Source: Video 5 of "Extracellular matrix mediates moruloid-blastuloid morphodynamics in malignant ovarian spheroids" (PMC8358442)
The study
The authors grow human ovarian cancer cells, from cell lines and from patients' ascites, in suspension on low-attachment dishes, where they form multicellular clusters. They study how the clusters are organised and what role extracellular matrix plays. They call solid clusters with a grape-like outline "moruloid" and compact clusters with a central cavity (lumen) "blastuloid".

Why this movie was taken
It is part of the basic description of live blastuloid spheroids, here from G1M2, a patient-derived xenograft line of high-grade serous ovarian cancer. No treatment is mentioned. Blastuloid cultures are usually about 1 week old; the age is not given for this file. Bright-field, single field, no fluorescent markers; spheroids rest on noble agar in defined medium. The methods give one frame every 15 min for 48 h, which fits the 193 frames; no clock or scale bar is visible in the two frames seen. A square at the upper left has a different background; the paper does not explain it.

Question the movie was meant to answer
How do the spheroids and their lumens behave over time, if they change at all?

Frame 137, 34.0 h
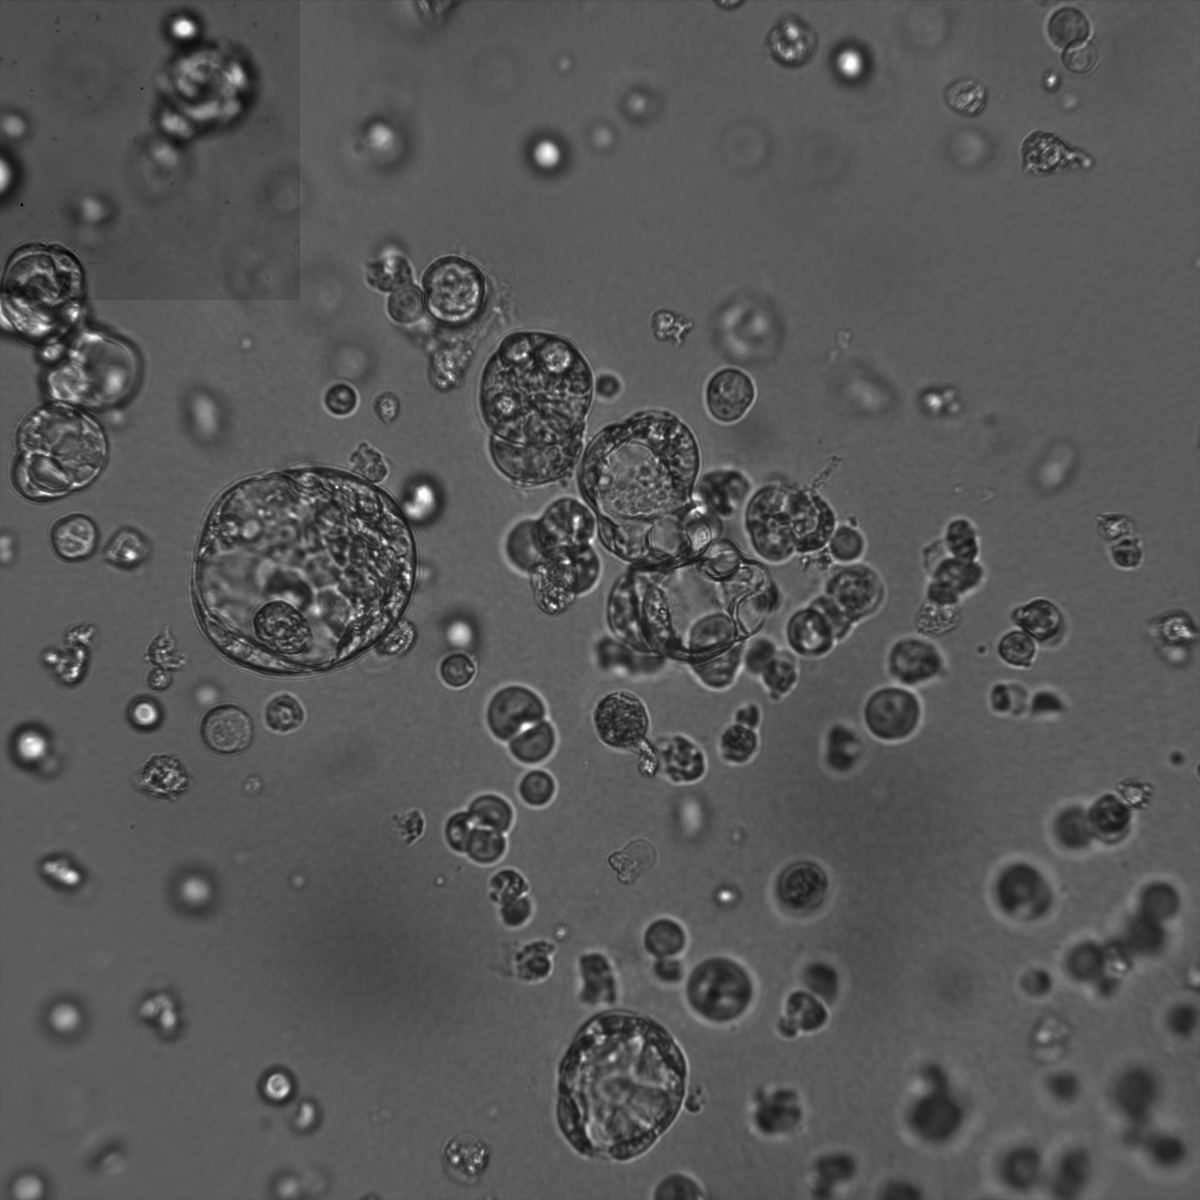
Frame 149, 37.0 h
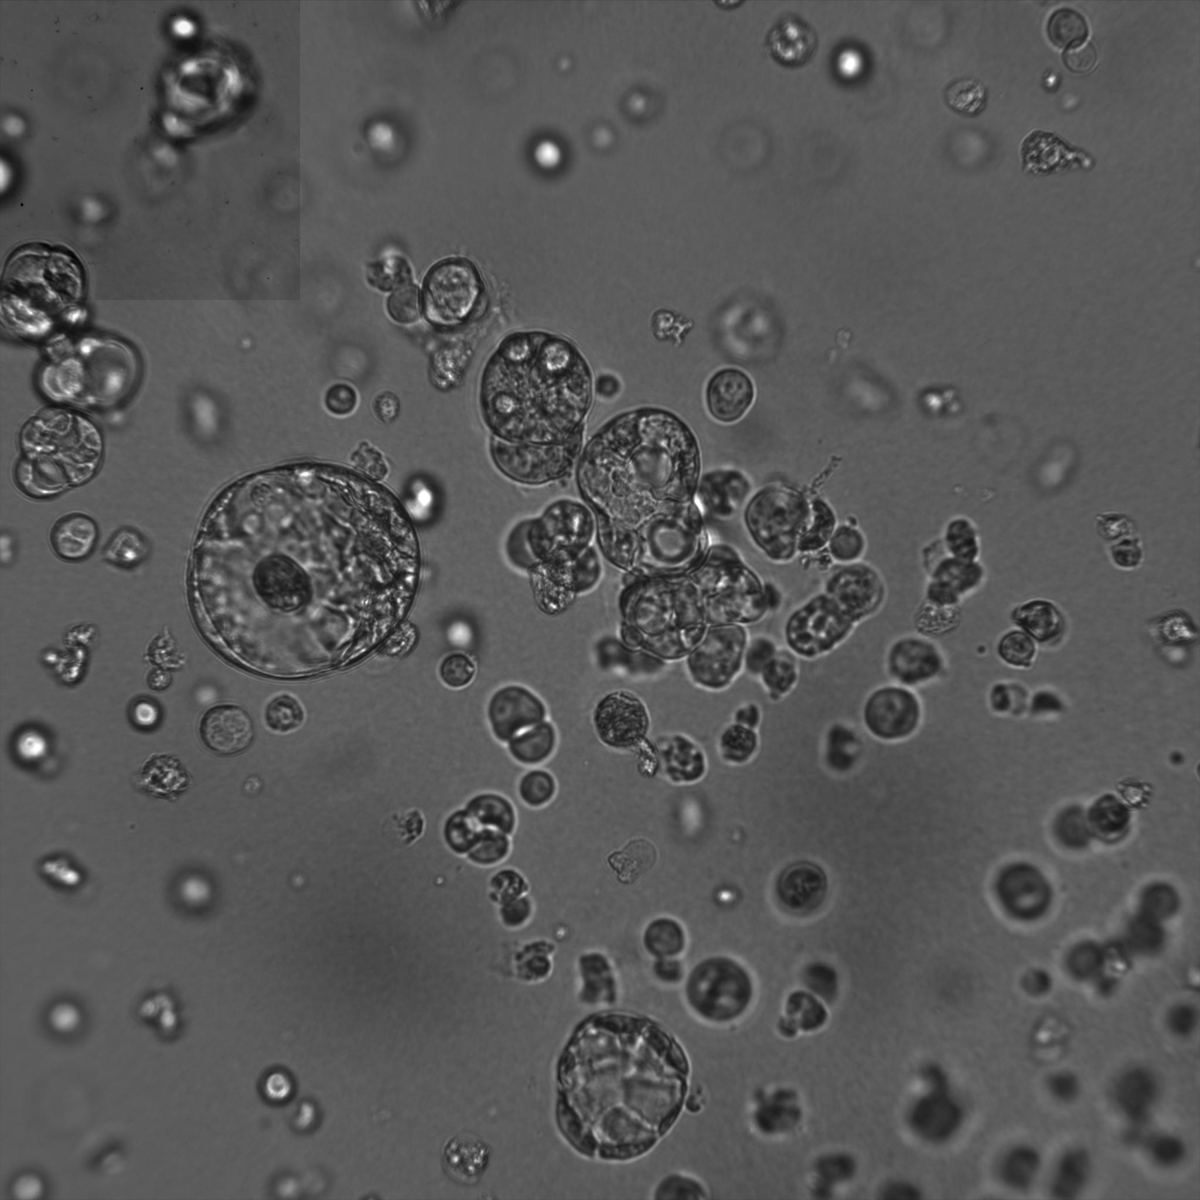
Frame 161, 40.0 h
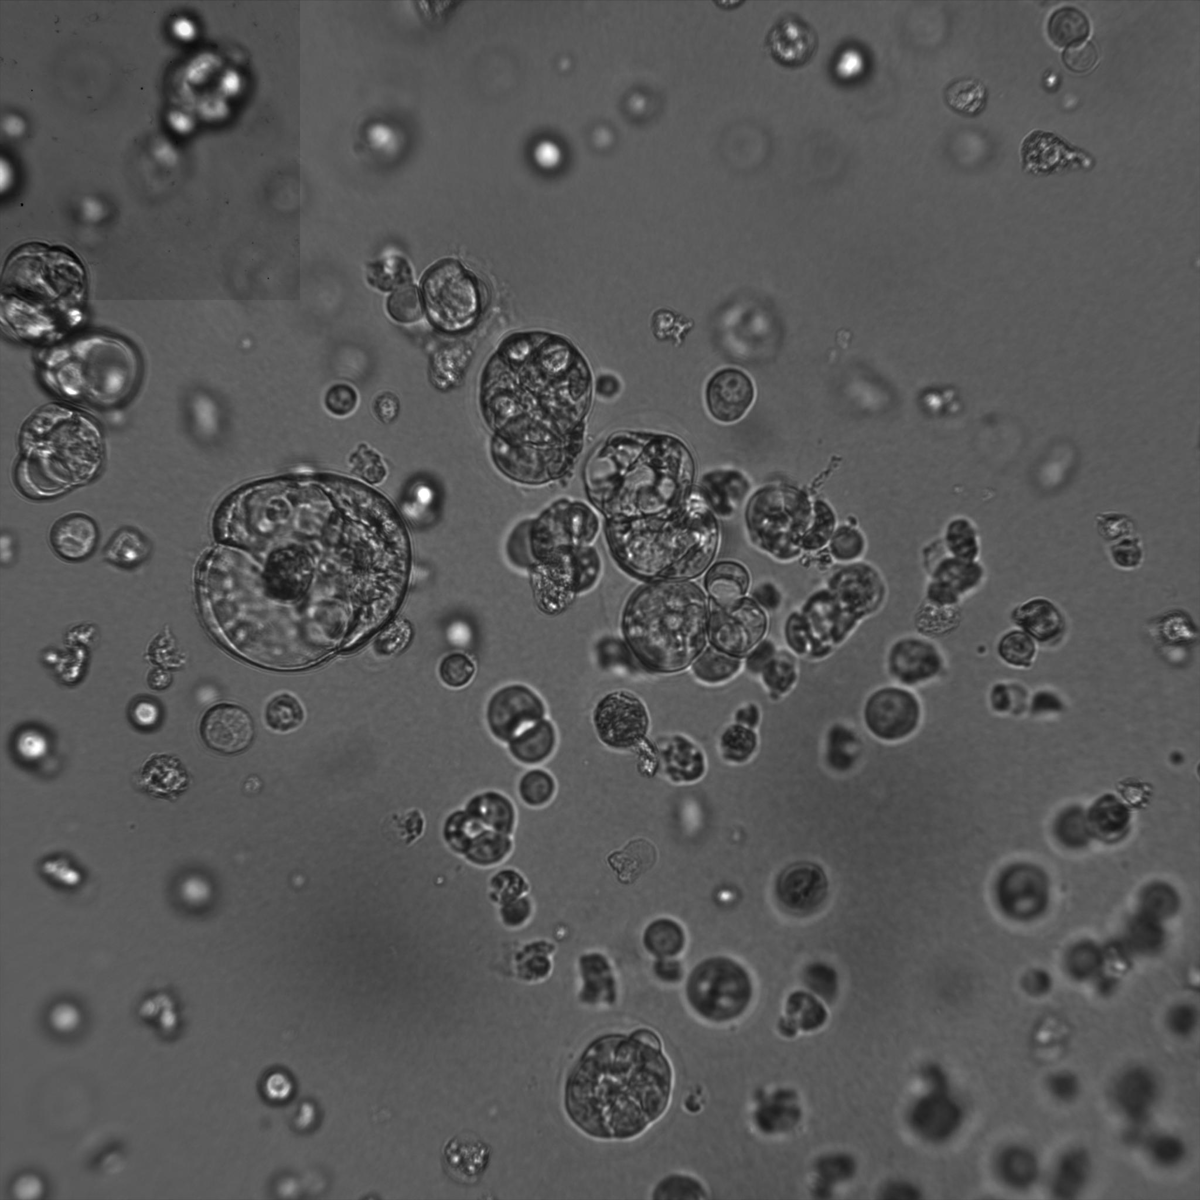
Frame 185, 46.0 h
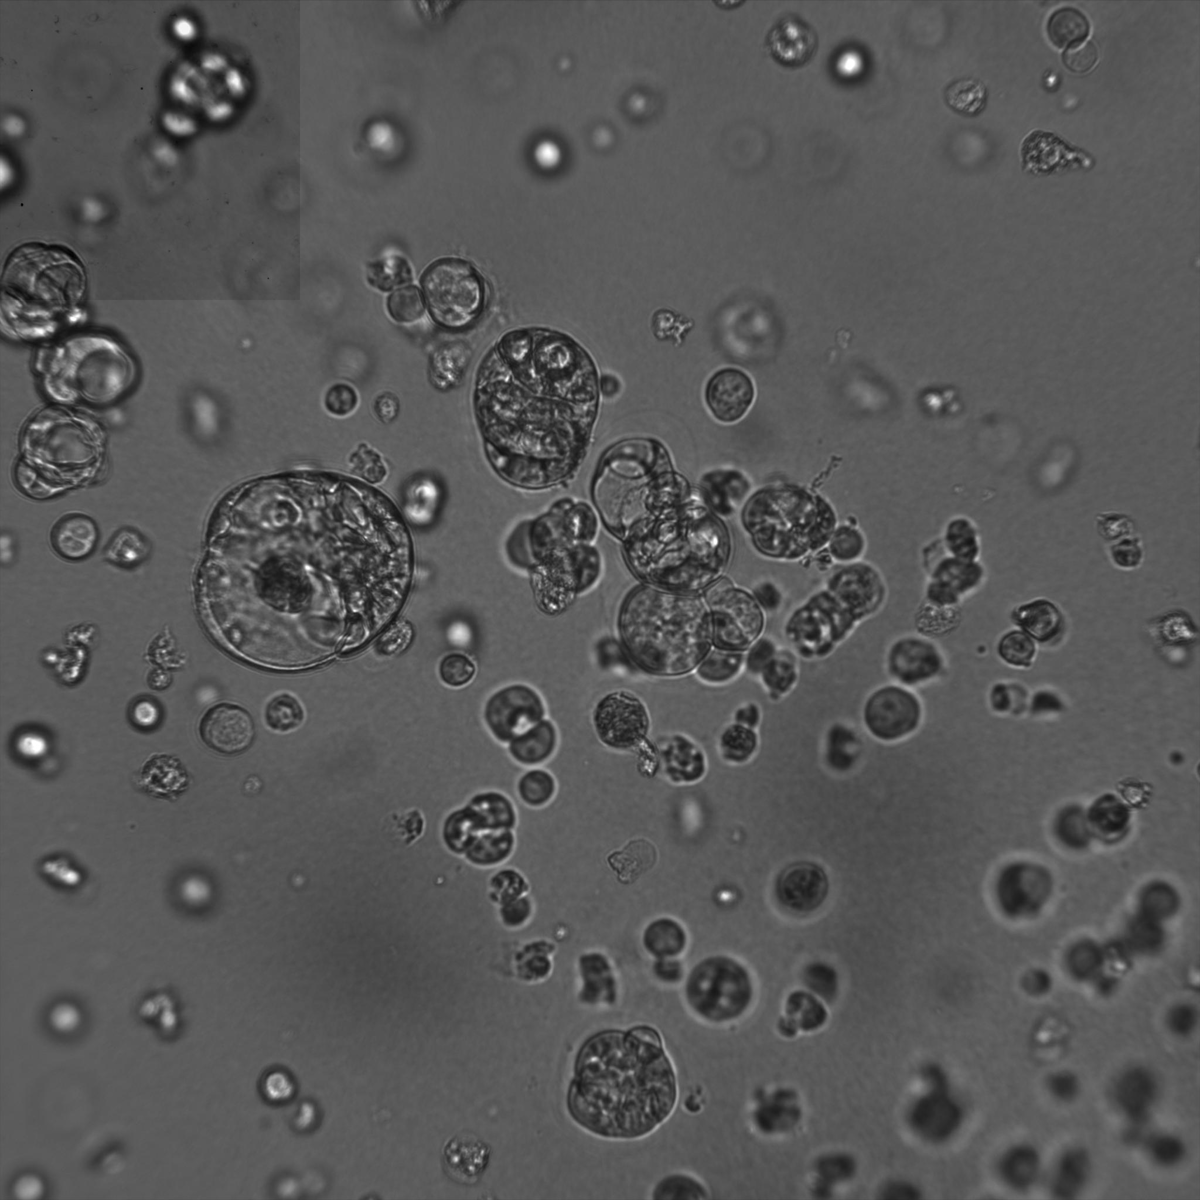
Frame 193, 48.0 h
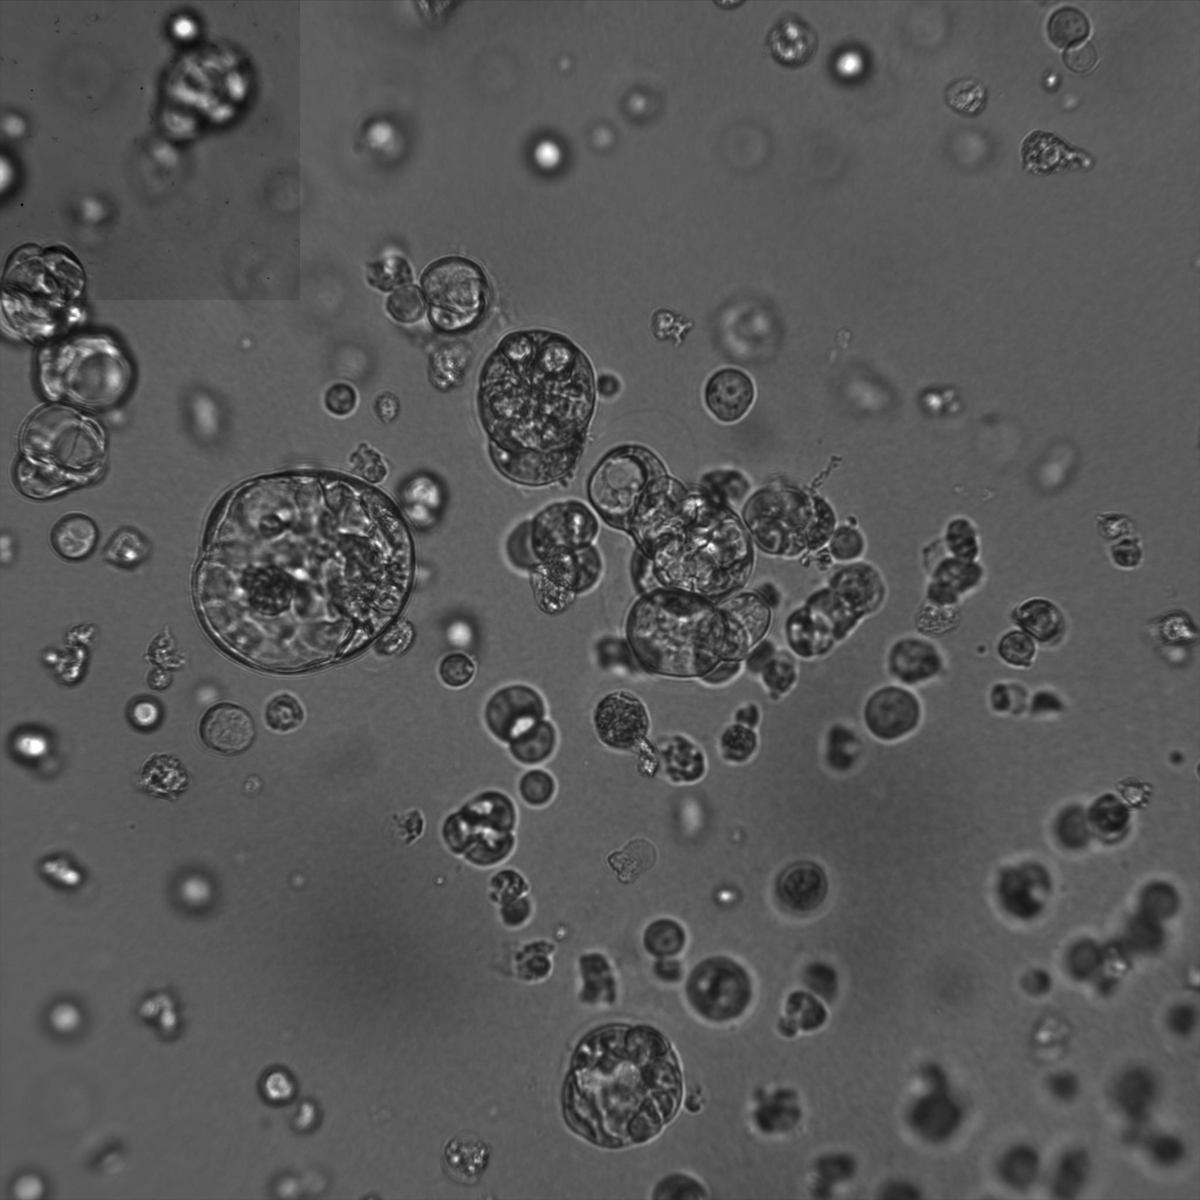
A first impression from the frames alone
The large blastuloid changes regime late: large abrupt collapses give way to small leaks at full size. Frames: collapses within one 15-minute interval end at 14.2, 19.2, 25.5 and 30.0 h. After about 34 h the spheroid stays at or above its earlier peak size, and only small dips and local folds occur (37.2, 40.0, 41.2, 44.5, 47 h). A fixed rupture size or tension would predict more collapses at this size. Inference: the wall may have gained cells, matrix or junction strength, fluid uptake may have slowed, or the wall may now vent early at folds like a relief valve. Frequent small leaks favour venting over a fully sealed wall. One spheroid and 14 h of quiet make this suggestive only.

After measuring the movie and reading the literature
One tumour cyst ends with only small leaks
One hollow ovarian-cancer cluster that repeatedly lost about 40-70% of its estimated volume made only small dips in its last third of filming, folding each time at one of two fixed places, but a neighbouring cluster did the opposite, so the change may be chance.

The tests that would settle this (lumenal dye, junction marker, 3D volume, more cysts) cannot be run on this bright-field movie, and the one neighbour measured contradicts a general change. What follows concerns one cyst.

Hollow balls of ovarian cancer cells fill with fluid, collapse and refill. I traced the large ball in every frame. Before 34 h, 6 of 16 dips lost 38-68% of its estimated volume; afterwards 0 of 9 reached 30%, ranging from 11 to 25%. The result stays at 0 of 11 or 12 with finer dip rules. The cyst did not stay above its old peak: only 5 of 57 late frames reached it. Late peaks were uniform, 217.7 +/- 3.1 px, against 192 +/- 14 px at 8-30 h. Drift and focus do not explain this.

The switch is less clean than it looks. Ten of 16 early dips were small too, and loss sizes do not differ significantly overall (p=0.05-0.32). At full size, 4 of 4 early dips became collapses if neighbouring dips are merged, but only 2 of 4 if not (p=0.0014 and 0.057). In two cases a small leak came first and the collapse followed.

Refilling was not slower, so reduced fluid uptake is a poor explanation. The wall did change: the lower left became smoother while the opposite side stayed dense. At every late dip the deepest fold lay at one of two places, left in 5 of 9 and lower right in 4 of 9. The right fold was never the deepest in 16 early dips; the left one was in 4. I lean towards early venting near this seam, at about 40%. The leak site is inferred; folds may only show where a slack wall buckles. A divided lumen or a herniated lobe is also possible (frame 179).

The neighbour had a 22 h gap between losses of 35%, then lost 64% and 56%. Neither of two OVCAR3 cysts traced in Video 4 showed the switch. Video 3 could not be traced. Chance therefore remains close behind.

The paper says only that lumens fluctuate. Figure 2H shows this cyst, but its 0, 6 and 12 h stills resemble frames 1, about 91 and about 190, so hours are nominal. Figures 4, S3 and S6 do not show the change. Hydra spheroids make a similar switch once a mouth vents early, and dye loss at collapse is known in ovarian blastuloids. What remains new is one tumour-cyst example.

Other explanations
1. Chance quiet spell in an irregular process, about 32%. For: the neighbour had a 22 h gap between >=35% losses, then lost 64% and 56%; loss-size tests not significant; the size-matched test weakens to p=0.057 unmerged. Against: 18.75 h to the end with no >=30% loss, while this cyst's earlier gaps were 4-7.25 h; tight late peaks.
2. Split lumen or herniated thin lobe, so that only part can empty, about 20%. For: clear lobe and neck in frame 179; a separate round lobe also in frames 86-92; new lower-right fold. Against: the lower-left wall also moves in, 4-8 px in 4 of 4 late leaks measured. No 3D test.
3. Tougher wall (cells, matrix, junctions), about 6%. For: it lingers near its old maximum. Against: it leaks at least as often (0.64 v 0.50 dips/h) and does not exceed that size much. No marker.
4. Slower uptake, about 1%: refill was equal or faster, though unfolding may exaggerate projected refill.
5. Drift, focus or tracing error, about 1%: controls exclude it. Projection error in true volume remains open.

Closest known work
PMC8664257 (passages opened), nearest in pattern: Hydra spheroids move from high-amplitude, low-frequency to low-amplitude, high-frequency inflation when a stabilised mouth releases fluid earlier. Same: big collapses give way to small leaks. Differs: animal tissue, known mouth, smaller expansions; here one tumour cyst, unchanged peak size, no proven opening. It cites Wang 2019 (PMC6818176), not openable.
PMC12590526 (opened), nearest in system: OVCAR3 blastuloids collapse partly or fully and recover; lumenal dye is lost at collapse; acidic pH arrests fluctuations. Differs: in the passages read, no within-cyst switch, uniform peak or fixed folds. Its supplements were not read.
PMC11925399 (passages opened): Hydra ruptures recur at actin foci. Same: repeated local sites. Differs: holes were seen there; only folds here.
PMC7903752 (passages opened): organoids rupture and collapse, depending on size and division rate; no such switch in passages read.
PMC11949850, PMC6993169, PMC10546075: abstract openings only; related elasticity or embryo collapse.
Left as new: one example, in one tumour cyst, of small near-uniform dips after large ones, with folds at two fixed sites.

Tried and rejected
Discarded traces: wrong centre, merged neighbours, V4 first try (redone in 32), V3. Rejected: slower uptake; growth above the old peak; the 30 h rupture as origin of the left fold (it existed at 14-26 h); a lobe that does not move at all; a general change with age (0 of 1 neighbour, 0 of 2 V4 cysts). Weakened on recheck: the size-matched collapse test, which depends on how dips are merged. One p=0.27 in a check came from rounded, hand-entered values and is replaced by a check.

